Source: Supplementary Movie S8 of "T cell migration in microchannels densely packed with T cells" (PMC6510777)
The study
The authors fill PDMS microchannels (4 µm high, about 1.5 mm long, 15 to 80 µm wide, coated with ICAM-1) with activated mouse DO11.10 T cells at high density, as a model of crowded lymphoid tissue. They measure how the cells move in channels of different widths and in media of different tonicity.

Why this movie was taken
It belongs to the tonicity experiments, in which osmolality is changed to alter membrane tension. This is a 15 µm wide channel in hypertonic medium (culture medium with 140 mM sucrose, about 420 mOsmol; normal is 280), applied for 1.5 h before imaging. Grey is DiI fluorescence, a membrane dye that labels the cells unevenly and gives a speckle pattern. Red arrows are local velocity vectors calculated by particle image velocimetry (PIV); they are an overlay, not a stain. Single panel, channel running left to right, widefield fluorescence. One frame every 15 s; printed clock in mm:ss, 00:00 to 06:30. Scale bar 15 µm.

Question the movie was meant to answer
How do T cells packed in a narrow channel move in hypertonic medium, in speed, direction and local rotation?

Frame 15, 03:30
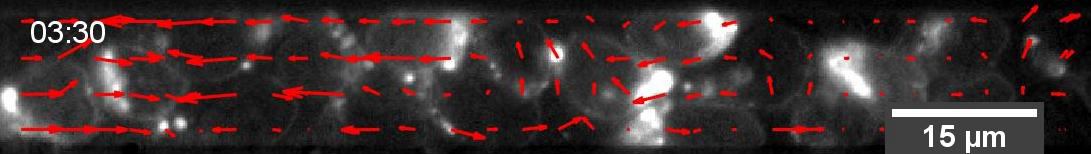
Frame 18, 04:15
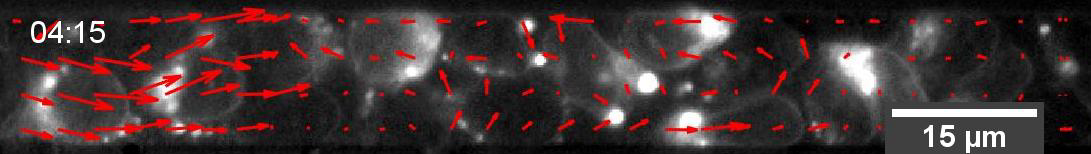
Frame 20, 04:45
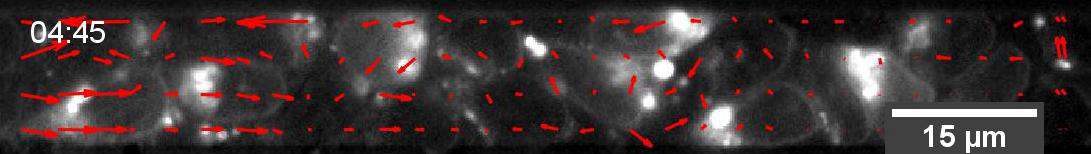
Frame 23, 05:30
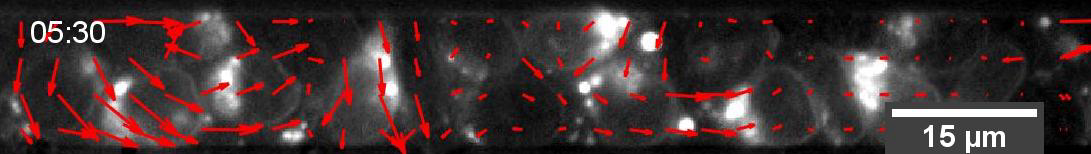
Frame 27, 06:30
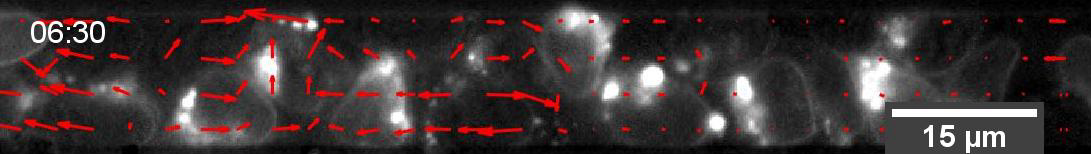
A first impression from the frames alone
A membrane bead traces a nearly closed anticlockwise loop between the opposing lanes. Frames: the bead sits mid-channel around 03:45-04:30. It then moves right and up (04:45-05:15), left near the upper lane (05:30), and sinks back toward its starting height by 06:30, ending within about 1 µm of where it began. By eye the loop is roughly 2.5 µm long and 4 µm tall and takes under 3 min. Cells on both sides meanwhile travel away or past. The sense of the loop matches the shear of the lanes (leftward above, rightward below). Inference: material caught between two opposing files may be rolled like a ball in a bearing, which would be local rotation below cell-cluster scale. The notes described the bead's rise and fall separately and concluded only that no cluster rotated. Alternatives: the bead is on a cell whose surface or body turns in place, or successive neighbours drag it by chance.

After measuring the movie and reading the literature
Looping membrane bead beside a turning T cell
In one event, a bright membrane bead traces a small, nearly closed anticlockwise loop in a packed channel while staying near the tail of a T cell that swings round to reverse; this points to a bead carried by one turning cell more than to a bead rolled between opposing files.

The loop is real, but it is one bead in one event. Tracked with arrow pixels masked, the large bead covers 10.9 µm in 165 s within 2.5 by 4.6 µm, ends 1.1 µm from its start, and circulates anticlockwise. An automatic tracker recovers it. Random-direction paths match area and closure in 0.2% of trials, but the window was chosen after seeing the loop.

The ball-bearing reading is poorly supported. The lanes do run left above and right below, so the sense agrees. But a body in a bearing spins in place, and this bead's centre moves 4.6 µm across the channel. Its speed and turning show no relation to lane shear over 11 intervals, a small sample, and it returns mostly after relative lane speed has dropped from 16 to 2-6 µm/min.

What is seen is a cell reversing. Up to frame 19 the bead lies at the tip of the DiI-bright rear of a cell pointing left. That rear moves only about 2 µm while the body swings from left of it to beneath it. Pole and bead each turn about 100° around the body; jittering the hand-marked centres leaves both turns clearly anticlockwise. The bead moves out from 2.0 to 4.4 µm from the bright rear as the upper cell's tail passes, then comes back to 2.2 µm.

Some measurements go against simple riding. Bead steps hardly align with pole steps (cosine 0.24), and the loop remains in the pole's frame, where its area is larger. The bead therefore moves around the rear and is not rigidly carried by it. The close agreement of bearings is partly built in, since both use the same body centres. No tether is resolved; light is stronger toward the rear, but haze could cause that. I therefore put a loosely held rear bead at about 0.6 and neighbours' tugging at about 0.25. Attachment and the pulling agent are untested.

Whether lane shear chose the sense of the cell's turn cannot be told from one event. There are no verified repeats in four other movies, and the other 15 µm movies viewed lack sustained opposing lanes.

The passages and figures of the source paper that I examined do not report the event; its vorticity is an absolute value at coarse resolution. U-turning with the old rear kept is described for neutrophils, and uropod-set direction for T cells. I score this low: probably an ordinary reversal made visible by a bright bead. Bright beads moving near cell tails could add apparent rotation to DiI velocity maps, which is an inference I did not test.

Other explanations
1. Free bead rolled by opposing lanes (first reader), about 0.10. For: lanes run left above, right below (mean -9.2 and +9.2 px/frame), same sense as the loop. Against: a ball in a bearing spins in place, whereas this centre moves 4.6 µm (inference). Bead step and turning do not follow lane shear (rho 0.0 and -0.15, n = 11, low power), and the return leg runs while relative lane speed is 2-6 µm/min (one interval 9.8 just before), after a peak of 16. Spin itself cannot be seen on a featureless bead.
2. Successive tugging by neighbours, about 0.25, raised because bead steps do not align with the pole. For: the leftward leg coincides with the upper cell's departure. Against: step alignment with the upper tail, lower tail and small bead is no better (cosines -0.07, -0.03, 0.04), and the bead starts and ends about 2 µm from the same pole.
3. Two beads linked, or overlay artefact, about 0.05. Against: one bead of that size throughout.
4. Cell turn driven by lane shear: compatible with the best explanation and not excluded; one event, with a 50% chance of the matching sense.

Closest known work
Nearest opened: PMC8595366, HL60 neutrophil-like cells. Same: polarised cells often steer the existing front into a U-turn and keep their rear. Differs: its channels prevent U-turns; no membrane bead.
PMC2808253 (opened): T cells on ICAM-1. Same: a stable uropod can dictate the axis of migration; a long tail can stay attached while the body moves (Y-27632). Differs: drug-treated, uncrowded, no looping bead.
PMC6510777 (source, opened): same movie, only averaged absolute vorticity.
PMC11473597 (not opened, abstract only): migrasomes; a lead for the bead's nature, untested.
Left as new: one bead excursion around the tail of one reversing T cell in a crowded channel. My searches found nothing on cells or beads rolled between opposing files.

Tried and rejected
Bead step and turning against lane speed: no relation. Step alignment with five neighbours, including the pole: best is the pole at cosine 0.24, not persuasive. Pole-frame and body-frame loops: neither shrinks (areas 10.1 and 20.9 µm²), so the loop is not simply the cell's displacement. Automatic loop search in five movies: recovers the target, but flags both senses (S8: 3 anticlockwise, 2 clockwise), and the other S8 hits looked like hand-overs, a bead pair passing, or the clock region, so the counts are not used. Dim beads in the same gap as a stationary control: two cannot be told apart in every frame. Resolved tether: only haze toward the pole.

